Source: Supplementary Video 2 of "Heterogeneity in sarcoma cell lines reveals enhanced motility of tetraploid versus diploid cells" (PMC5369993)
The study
The authors compare two human sarcoma cell lines, MFH152 and MFH137, with non-transformed human fibroblasts (IMR90). Both sarcoma lines come from tumours that overexpress a set of mitotic genes called CINSARC. The authors measure cell cycle, chromosome content, migration and invasion in culture.

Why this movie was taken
Other assays in the study follow cells moving as a group; here cells are seeded sparsely on glass carrying narrow straight lines of fibronectin (CytooChips Motility), so that individual cells can be followed along a track. Cells are untreated. Phase contrast, no fluorescent marker. Three strips are stacked, one line per cell type, labelled from top to bottom IMR90, MFH152, MFH137; each was recorded in a separate well, then cropped and combined. One image every 15 min; the printed clock (h:min) runs from 00:00 to 34:30. Scale bar 50 µm.

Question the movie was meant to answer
How do individual cells of each of the three types behave and move along the lines over time, and do the types differ?

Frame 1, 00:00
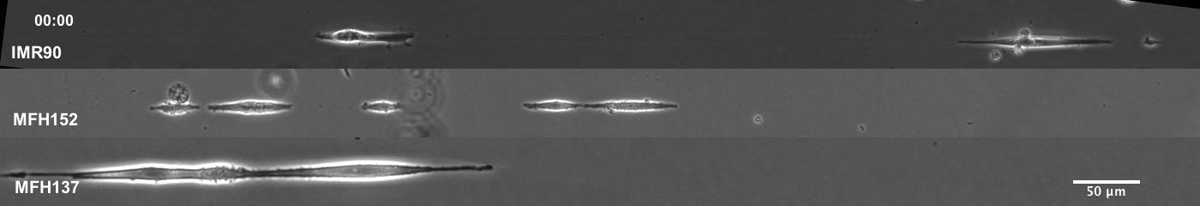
Each cell is confined to a narrow fibronectin track, so it can spread and crawl in only two directions. Integrins grip the fibronectin, actin polymerization pushes out a leading lamella, and actomyosin contraction pulls the nucleus and tail along. To travel persistently, a cell must keep one end dominant as the front; two equally strong ends pull against each other and stall it. The experiment asks whether two sarcoma lines crawl, turn and respond to neighbours differently from normal IMR90 fibroblasts.

At the start, all three types have already attached and stretched along their lines, with a thicker body, probably around the nucleus, tapering to thin ends. The bright phase halo shows that the bodies stand tall on the narrow track. The two IMR90 cells are well separated, roughly 70 and 115 µm long. The MFH152 cells are mostly shorter; the one in the close-up is only about 30 µm, with a small dark, probably adherent, tip at each end and no clear front. Two others touch end to end. MFH137 is far larger: what look like two cells joined end to end cover more than 350 µm, and a long thin process reaches onto free track. One frame shows shape but not direction or speed, and so few cells can only suggest differences between types.

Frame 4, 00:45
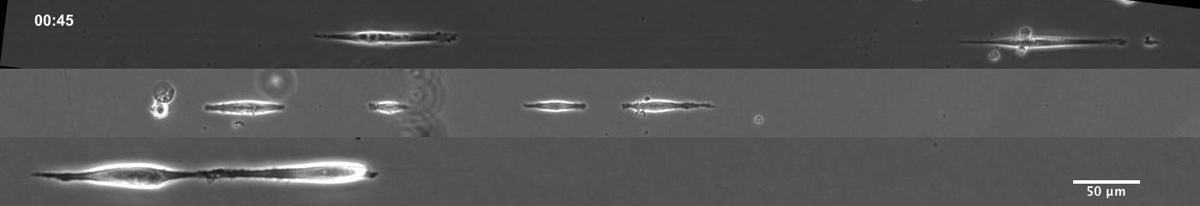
The cells are beginning to break symmetry, and adhesion release at the ends decides how they move. In MFH137, the long free process holds its tip in place until 00:30, then recoils by about 85 µm within one 15-min interval. The blunt, bright end it leaves suggests stored actomyosin tension was freed when the tip's adhesions failed. The opposite end also shortens, but the two bodies stay linked by a thin dark bridge, so this is mainly shortening rather than clear travel.

In MFH152, the touching pair separates by 00:15. One cell stays put while the other extends away, its front advancing about 28 µm and its rear following, perhaps a contact response. The small cell beside the granular sphere rounds up by 00:15 and stays round; mitosis, detachment or death are all possible.

The shorter IMR90 cell advances one end about 34 µm while its rear fluctuates without net gain, so it lengthens; its body follows more slowly. The other IMR90 cell extends only slightly.

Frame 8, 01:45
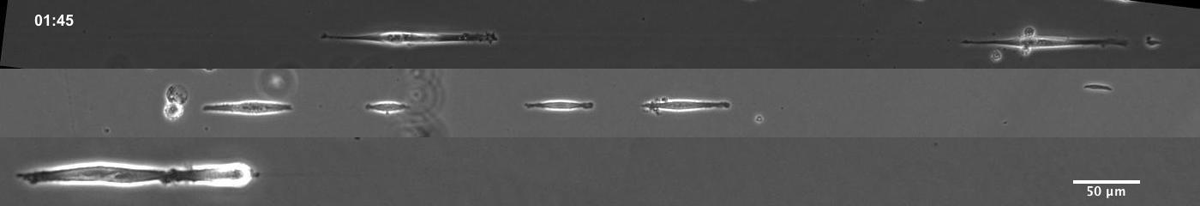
MFH137 still fails to hold its outer end, so contraction keeps winning over adhesion there. That end draws back about 89 µm in the hour, fastest in the first and last intervals (about 29 and 37 µm). In between, it regrows a dark tapered tip, probably a brief re-adhesion, before going blunt and bright again. The linking bridge thins almost to a gap at 01:00, supporting two cells; they then press ruffled ends together as the pair shortens from about 257 to 179 µm. The far end advances only about 11 µm.

The shorter IMR90 cell now moves its body about 19 µm behind a branched, exploring front, which gains about 30 µm while the rear barely follows. The other IMR90 cell retracts one end and re-extends it.

The leading MFH152 cell first reaches backward, then releases about 23 µm of rear and moves on, a stretch-and-release step. The others nearly stall, and the rounded one shows no division; its drift with the sphere suggests weak attachment.

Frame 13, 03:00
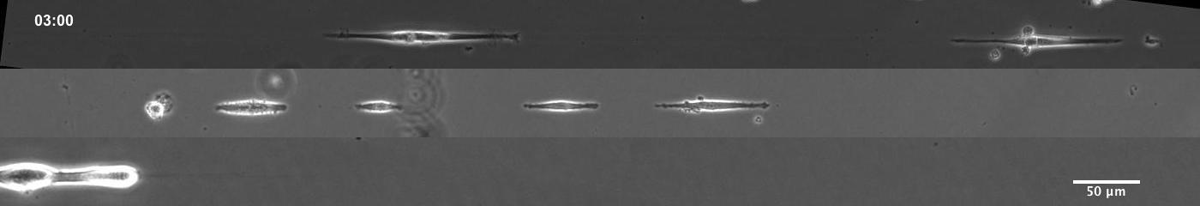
MFH137 is now truly travelling as a linked pair, going beyond the mere shortening of earlier notes. After 02:00 the leading body moves steadily away from the trailing cell's outer end, and its front leaves the field. By 02:15 the trailing cell has extended its outer tip about 10 µm and the link has stretched thin, as if the cells were pulling against each other. The tip then gives way, drawing back about 95 µm by 03:00 in uneven steps, with its body following. Adhesion failure plus towing through the intact link probably explains this, though active crawling could contribute.

The leading MFH152 cell advances its front about 29 µm at a steady pace. Its rear releases about 18 µm by 02:15, then re-extends slightly, so polarity is dominant but not locked. Its neighbours move little; the leftmost spread cell shortens late. The rounded cell, undivided after more than 2.5 h, keeps drifting, making ordinary mitosis less likely.

IMR90 stays slower: one front gains about 16 µm while its rear slips and recovers; the other cell's ends fluctuate around a stationary body.

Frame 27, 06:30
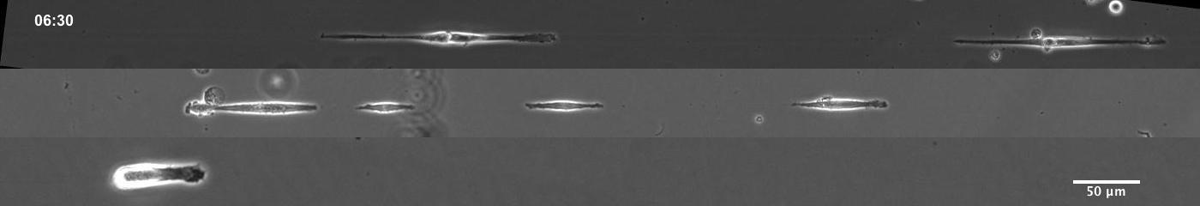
MFH137 reverses. The trailing cell, dragged blunt-ended until at least 03:00, has by 03:30 rebuilt a dark, ruffled, probably adherent lamella at that same end. It then crawls back into the field at about 30 µm/h, so the cell can generate its own traction and is not simply towed. Its rear stretches into a thin tail by 06:00, then recoils at least 85 µm by 06:30 as the body jumps forward. The failed strand could be its own tail or the link to its partner, which is out of view.

The leading MFH152 cell stays polarized: its front advances about 88 µm. Fast rear release until 04:45 halves its length; the rear then lags while the cell re-stretches. The rounded cell respreads with two tips, rounds again, then moves to touch its neighbour, making death or simple detachment unlikely.

IMR90 mainly lengthens. The left cell's front and nuclear region advance nearly 30 µm while its tail stays anchored, suggesting firmer rear adhesion.

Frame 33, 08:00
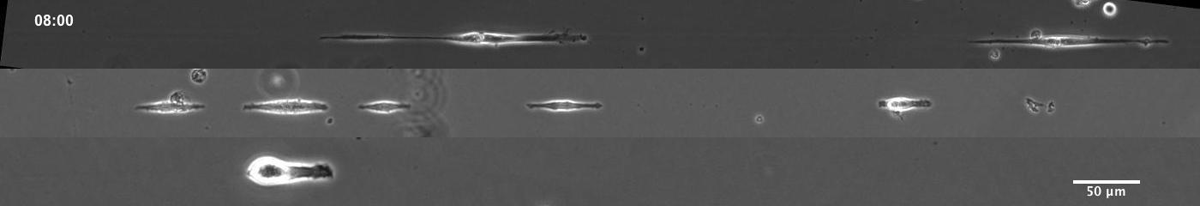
MFH137 has turned its restored polarity into fast crawling: the single visible cell advances its dark, ruffled front about 95 µm in 1.5 h, roughly twice its earlier speed. The front moves in every interval, while the rear regrows a small, probably adherent foot and then lets go in jumps, one leaving a dark remnant on the track at 07:15. With no visible partner attached, this is self-powered movement.

In MFH152, the touching pair separates between 07:00 and 07:15. The left cell crawls away, gaining about 36 µm before pausing, and its neighbour then withdraws its near end about 19 µm. Contact repulsion or simple loss of attachment could explain this. The granular sphere travels with the now spread cell, so their earlier shared drift need not mean weak attachment. The leading cell advances steadily, about 33 µm, then releases 50 µm of tail by 08:00.

The left IMR90 cell advances its nuclear region and front over 20 µm with its tail still anchored, reaching about 200 µm; the other shows little net travel.

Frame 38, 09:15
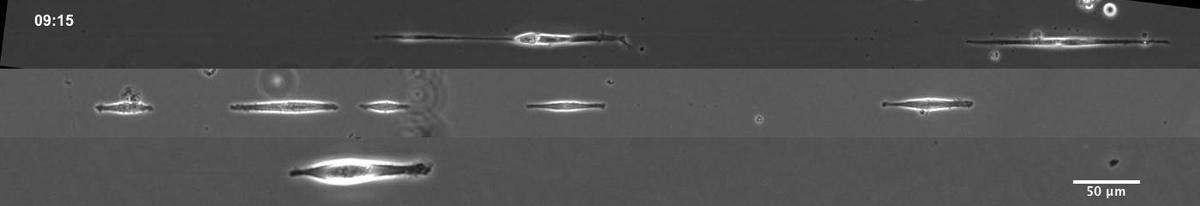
In MFH137, the front keeps its dominance but the rear regains grip. The front advances about 73 µm at nearly 60 µm/h. A small rear foot, probably adhesive, appears and is lost by 08:30, and the blunt rear keeps pace until 08:45. A dark foot then regrows and extends about 13 µm backward. The body slows and the cell stretches from about 65 to 105 µm, so front protrusion now partly goes into lengthening.

The leading MFH152 cell shows the same tug-of-war in cycles: its front gains about 32 µm while the rear reaches backward, lets go by about 25 µm between 08:30 and 08:45, then reaches back again. The leftmost cell releases its rear by 08:15 and continues away from its former neighbour, which lengthens at both ends without travelling.

The left IMR90 cell's anchored tail finally recoils about 42 µm between 08:45 and 09:00, after the nuclear region had already moved forward. Firmer rear adhesion thus delays release rather than preventing it; the other fibroblast stays in place.

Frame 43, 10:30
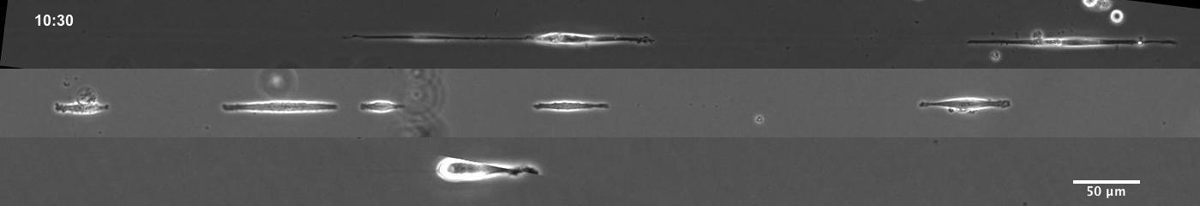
MFH137 now crawls by a repeated stretch-and-release cycle: the front protrudes almost steadily while the rear grips and lets go. Its front advances about 79 µm, at just over 60 µm/h. The rear jumps about 51 µm by 09:30, leaving a rounded, bright back, then extends a dark, probably adherent foot about 8 µm backward by 10:00. The cell restretches from about 71 to 107 µm before the foot gives way, and the rear jumps 42 µm by 10:15. Both releases start near 105 µm, so rising tension may overcome rear adhesion, though timed adhesion disassembly could do the same.

Two MFH152 cells show smaller versions. The leading cell gains about 28 µm at its front, drops 33 µm of rear by 10:00, then reaches backward again; the leftmost gains about 31 µm and releases its rear last. The cells between them barely travel.

The left IMR90 fibroblast regrows its recoiled tail about 22 µm backward while its front and nuclear region advance 15–18 µm, so it spreads to about 230 µm without releasing.

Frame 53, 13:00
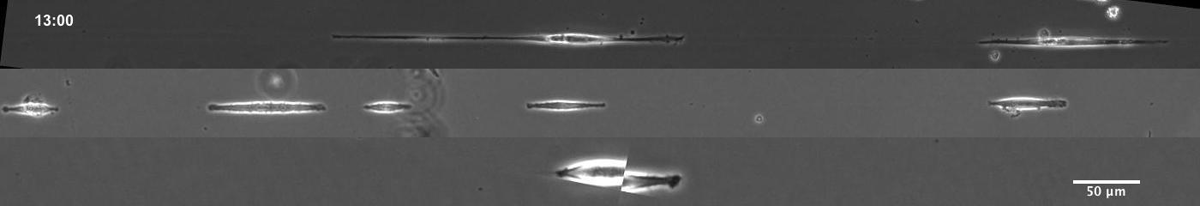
MFH137 keeps its front/rear polarity, but its rear grips longer. The front advances about 109 µm, slowing to about 45 µm/h, while the rear foot extends backward before each release, by about 27 µm in the second cycle. The cell stretches to about 116 µm by 11:15, drops roughly 65 µm of rear by 11:45, restretches to about 131 µm by 12:30, then drops another 55 µm. The step across its body is an image-join artefact. Since releases no longer come near 105 µm, length alone does not set the trigger; probably adhesion strength or turnover varies too.

Two MFH152 cells travel similarly: the leading cell gains about 43 µm and releases 39 and 34 µm of rear, and the leftmost travels about 39 µm. Its former neighbour drops 30 µm from one end but regrows most of it, so release without a dominant front gives little travel.

The left IMR90 fibroblast still spreads both ways, reaching about 265 µm, with its nuclear region barely moving.

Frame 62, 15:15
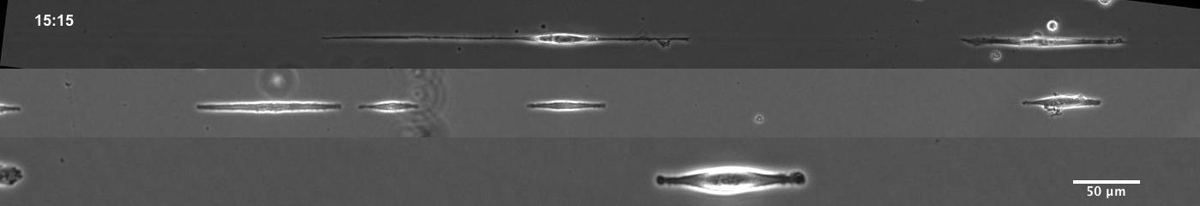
MFH137 slows slightly again but stays polarized. Its front advances about 93 µm, near 41 µm/h. After stretching to about 100 µm, the cell drops roughly 42 µm of rear between 13:30 and 14:00; the rear then slows until 14:45, regrows a dark, probably adherent foot and reaches back about 18 µm as the cell restretches to about 112 µm. A second MFH137 cell pushes a dark, ruffled tip into the field by 15:00; it could be the lost partner, but its identity is unknown.

The leading MFH152 cell first extends 14 µm backward, then releases about 43 µm of rear between 14:00 and 15:00 while its front gains about 30 µm. The leftmost is crawling out of view. Its former neighbour lengthens both ways, narrowing the gap to the next cell.

The left IMR90 fibroblast plateaus near 275 µm, its ends probably balanced. The other retracts its outer end unevenly by about 32 µm and widens the opposite tip, with its body still: perhaps early polarization.

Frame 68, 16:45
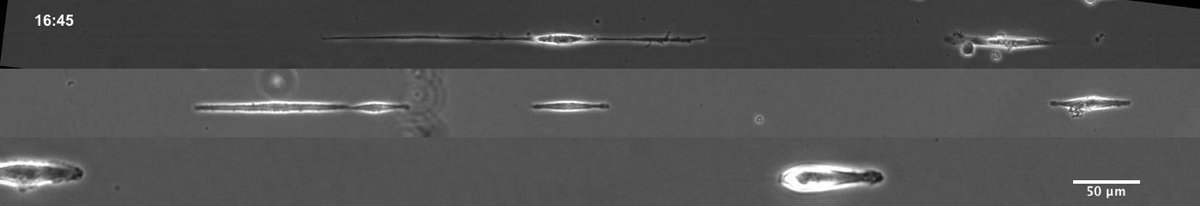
The second IMR90 fibroblast shifts toward one end, extending the earlier hint of polarization. Its outer end withdraws slowly until 16:00, drops about 28 µm by 16:15, then keeps shortening and leaves a dark remnant on the track. The body follows by roughly 30 µm toward the opposite tip, which fans into a ruffled lamella by 16:30. Losing rear adhesion probably lets that tip lead for now. The left fibroblast stays stretched, its body still.

MFH137 keeps its polarity: its front advances about 57 µm (38 µm/h), while the rear first reaches back, stretching the cell to about 130 µm. It then releases in two jumps of roughly 35 µm, trailing thin threads, probably retraction fibres. The second MFH137 cell crawls the same way at about 30 µm/h.

The leading MFH152 cell repeats stretch-and-release, gaining about 22 µm in front. Two non-travelling neighbours close their gap, mainly as the smaller moves over, touch by about 16:30 and have not repelled each other by 16:45.

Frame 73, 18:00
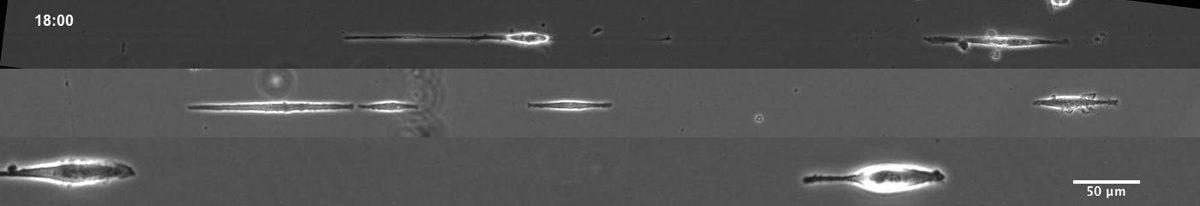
The left IMR90 fibroblast ends its long two-way stretch abruptly, as adhesion at its branched end fails. That end slips about 25 µm by 17:15, holds, then recoils about 85 µm between 17:45 and 18:00, leaving a dark remnant. Length drops from about 285 to 155 µm and the body shifts toward the still-attached end, suggesting stored tension was released. The other fibroblast regrows about 15 µm at each end while its body stays put, so neither end is yet dominant.

MFH137 keeps its polarity. The front advances about 46 µm (37 µm/h), while the rear releases, regrows a foot and draws it into a thin dark process, restretching the cell to about 105 µm. The second cell follows at about 31 µm/h.

The leading MFH152 cell loses front dominance: its outer end withdraws about 21 µm by 17:15 as the end facing its neighbours extends about 23 µm by 17:45. Both changes then partly reverse. The touching pair parts by 17:00, but only by a few µm, so any repulsion is weak.

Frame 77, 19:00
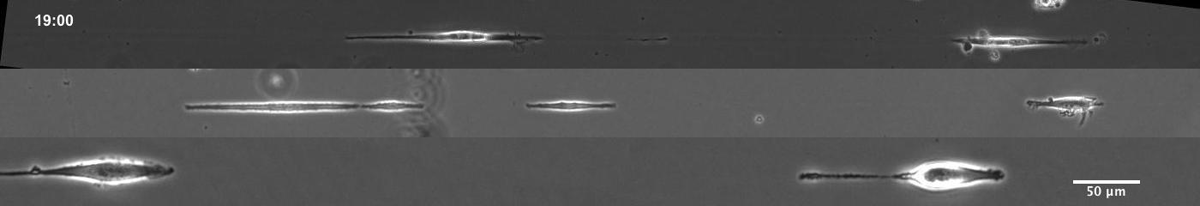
MFH137's leading cell now shows unusually firm rear adhesion: its tail foot stays within about 3 µm of one spot while its nucleus and ruffled front advance over 40 µm at a steady 45 µm/h. The cell stretches from about 105 to 152 µm, its longest here, as the tail thins into a beaded thread without releasing. Front traction therefore works even with the rear held. The second cell keeps pace at about 29 µm/h.

The left IMR90 fibroblast's recoil continues to 18:15, pulling its rounded body nearly 50 µm toward the anchored end. The body then flattens while the recoiled end regrows a branched tip by about 37 µm by 18:45, so release reset the cell's shape without reversing its polarity. The other fibroblast's former lamella end drops about 27 µm after 18:45 as the opposite tip extends about 14 µm, so neither end dominates for long.

The leading MFH152 cell's outer end gains 13 µm, then withdraws 23 µm while its other end extends, suggesting unstable polarity. The paired cells touch again by 18:45 without repelling.

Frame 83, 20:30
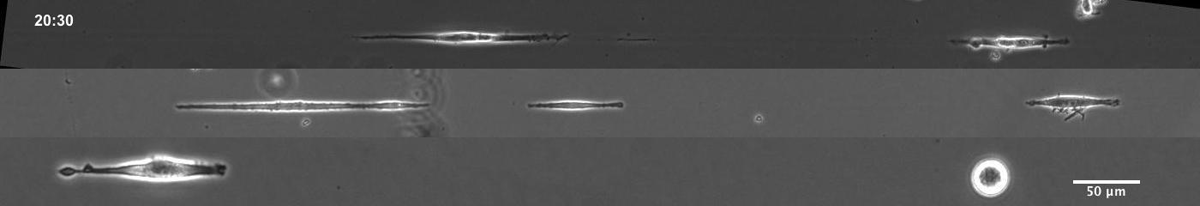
The leading MFH137 cell abruptly gives up its polarity and rounds up, most likely to enter mitosis. Until 19:45 its front advances at about 41 µm/h with the tail still anchored, stretching the cell to about 180 µm. By 20:00 both ends have drawn in, leaving a thread-like remnant, and by 20:15 it is a bright sphere roughly where its body was. Loss of front and rear together argues against another rear release. In dividing cells generally, adhesions disassemble and cortical tension rises; detachment or death remain possible, since it has not divided. Its follower crawls on at about 27 µm/h, its beaded tail now following.

The right IMR90 fibroblast stretches to about 136 µm, then drops about 21 and 31 µm from its two ends by 20:15, but stays spread. The left one extends its branched tip, body still.

The leading MFH152 cell regains its outer front, about 28 µm after 19:15, and releases its opposite end by 20:00. The pair stays in contact, so repulsion remains weak.

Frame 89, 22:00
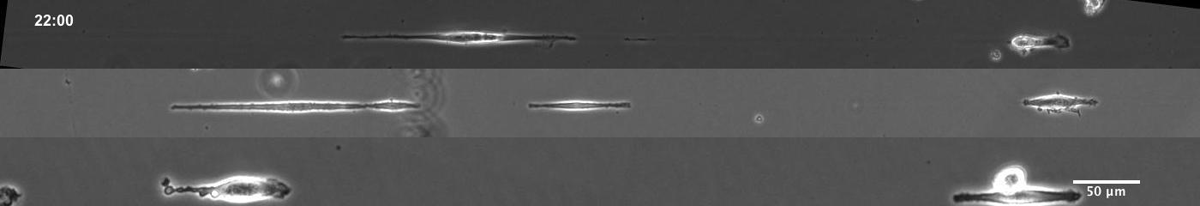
The MFH137 leader was indeed entering mitosis. Within 15 min its sphere becomes a chain of bright lobes, as expected of cytokinesis. More than two lobes at 20:45 leave blebbing or a multipolar split possible. By 21:15 one daughter has put two dark feet on the track. It respreads both ways almost equally to about 94 µm by 22:00, restoring adhesion before choosing a front. Another rounded body stays perched on it, probably a sister unable to reach fibronectin. The follower still crawls, its front gaining about 48 µm while its beaded tail slips, holds until 21:30, then drops about 57 µm. Another MFH137 cell enters behind it.

The leading MFH152 cell truly reverses between 20:45 and 21:45, both ends and body moving about 20–27 µm toward its neighbours, then partly slips back. The pair stays in contact.

The right IMR90 fibroblast extends the end facing the other fibroblast about 23 µm, then recoils it about 65 µm after 21:30, pulling its body along. The left one lengthens slightly, body still.

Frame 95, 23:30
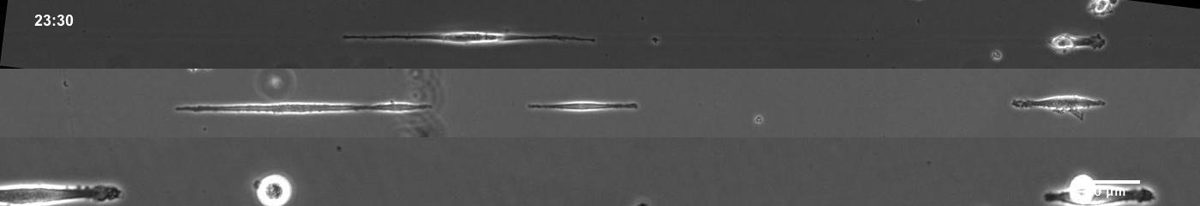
A second MFH137 cell, the follower, now probably enters mitosis, repeating the leader's sequence. Its rear drops about 37 µm by 22:15 while front gains fade from about 15 to 7 µm per interval. By 23:00 both ends have drawn in, leaving a bright sphere. It stays undivided at 23:30, so detachment remains possible.

The respread MFH137 daughter breaks symmetry and resumes its mother's direction: its front advances about 52 µm, while its rear releases about 45 µm by 22:30, regrows, then releases similarly by 23:15. It carries the rounded body along, so the two remain attached. The third MFH137 cell crawls at about 50 µm/h.

The right IMR90 fibroblast reverses twice as its ends alternately extend and withdraw, so it is motile but not persistent. The leading MFH152 cell moves outward until 22:45, then its inner end takes over, extending about 25 µm after 22:30. The MFH152 pair stays joined; the left fibroblast extends one tip about 15 µm, body still.

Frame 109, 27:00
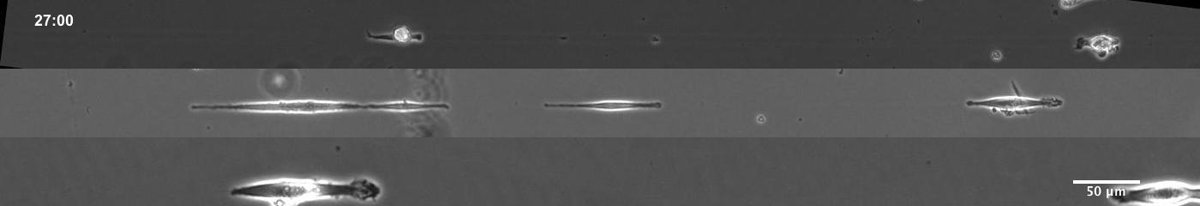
The left IMR90 fibroblast's long two-way stretch fails again, at the end facing the other fibroblast. That end shortens only slightly until 26:45, then recoils about 108 µm within one 15-min interval, leaving a dark remnant. The rounded body is pulled about 60 µm toward the surviving grip, so stored tension, not gradual crawling, moves the cell. Both tips persist, making mitotic rounding less likely. The other fibroblast keeps reversing.

The MFH137 daughter reaches the field edge by 24:30, then probably reverses with its sister. Its rear grows back about 14 µm as a thin process from 25:15, recoils by 26:00, and a dark ruffled front then leads back into view; the perched sphere has gone and a second body is linked behind by 27:00. The turn itself is partly out of view.

The other MFH137 sphere stays undivided for at least 2 h 15 min, so delayed mitosis or detachment fits too. The third cell reaches it by 25:15, pushes it aside and keeps crawling at about 55 µm/h, unrepelled.

The leading MFH152 cell sustains its reversal: its inner end gains about 46 µm by 26:30, then slips back. A middle MFH152 cell, long stationary, now moves: its body shifts about 24 µm toward its slowly advancing front while its rear lets go by 26:00, then grips again.

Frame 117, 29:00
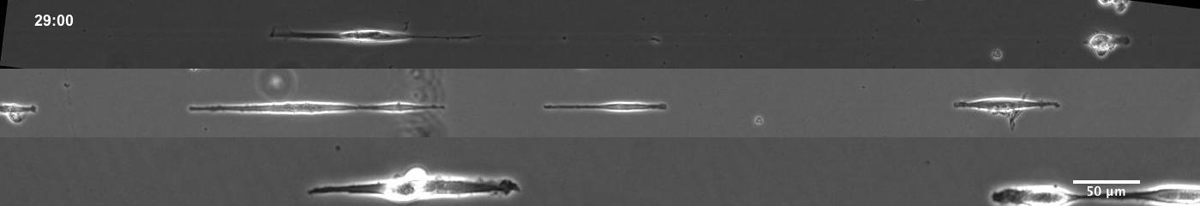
The left IMR90 fibroblast rebuilds adhesion at both ends after its recoil. It lengthens from about 42 to 109 µm almost symmetrically by 27:45, then the end facing the other fibroblast stalls near 28:15 and thins. The branched outer end gains another 23 µm or so as the body follows it, so the grip that survived the recoil probably becomes the front. The other fibroblast's foot keeps switching sides around a rounded body, without net travel.

The third MFH137 cell keeps its front dominant at about 52 µm/h. Its rear drops about 42 µm between 27:15 and 28:00, then lags, stretching the cell to nearly 160 µm. A bright sphere rides with it, probably the displaced one, so it was carried along rather than left behind. Facing it, the linked MFH137 pair approaches at about 44 µm/h, its bridge thinning to a thread near 28:15 and thickening again. They are probably the leader's two daughters, both now spread and travelling back the way their mother came.

The leading MFH152 cell's inner end gains about 21 µm, then mostly loses it; its polarity remains unstable. Another MFH152 cell enters by 28:15, while the pair stays joined.

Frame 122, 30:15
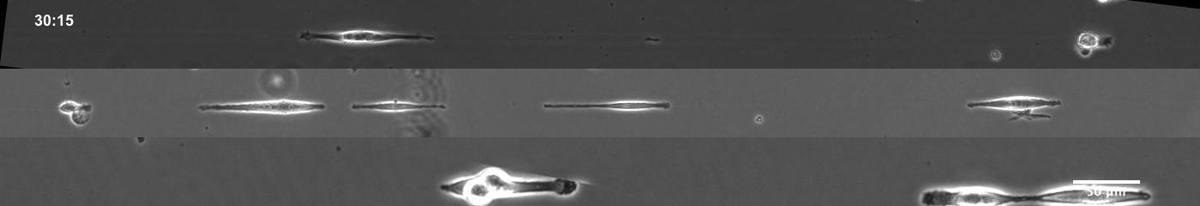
The third MFH137 cell is still travelling, but mainly by recovering length. Its rear advances in every interval, about 99 µm in total, while its front gains only about 42 µm (34 µm/h), so it shortens from about 158 to 101 µm. Rear adhesion is probably releasing faster than the front protrudes. The carried sphere dims and by 30:00 two rounded bodies lie side by side. The carrier keeps its own dark front throughout, so division of the carried cell, about seven hours after it rounded, fits better than rounding of the carrier, though no chromosome marker confirms it. The facing linked pair still approaches at about 42 µm/h, its rear recoiling about 36 µm by 30:15.

The left IMR90 fibroblast's branched end gains about 10 µm by 29:30, then both ends withdraw, fastest just before 30:00, by roughly 30–40 µm. Its body shifts only about 14 µm toward the branched end before slipping partly back, so that end is not yet a stable front.

One MFH152 cell retracts about 26 µm from its partner, which stays still. The cell that entered carries a granular sphere at about 32 µm/h, so it is probably the departed leftmost cell returning.

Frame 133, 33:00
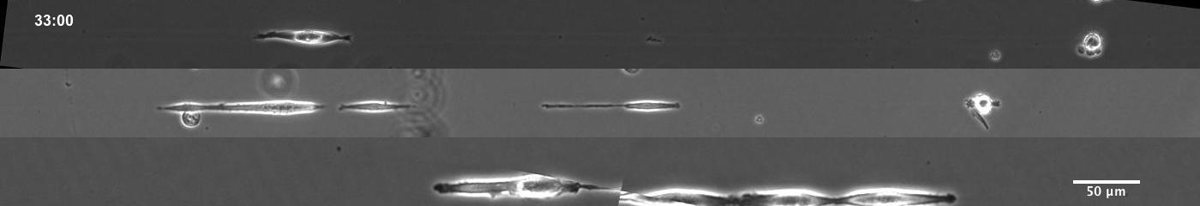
The leading MFH152 cell stops travelling and probably enters mitosis. By 30:45 its roughly 70 µm spindle is a bright sphere; it stays round until about 32:15, turns irregular by 32:30, and has dark feet on both sides at 33:00. Two-sided re-adhesion fits mitotic exit, but separate daughters are not resolved.

The MFH137 carrier and its two rounded bodies spread into three bodies in a row by 33:00, joined by thin strands. The carrier's end advances about 48 µm/h after 30:45, while the opposite end moves away at about 16 µm/h. Three bodies from a carrier and one sphere argue for a division and against death. The carrier meets the facing pair by 33:00 without visible repulsion yet; the pair's rear has just recoiled about 50 µm by 32:45.

The left IMR90 fibroblast recoils to about 43 µm by 31:15. After 31:30 both ends move away from the other fibroblast, carrying the body about 50 µm: genuine travel. The other rounds up, feet withdrawn.

The returning MFH152 cell contacts the pair, which had rejoined and then parts slightly. The middle cell keeps shifting forward, about 14 µm, from a thinning tail it does not release.

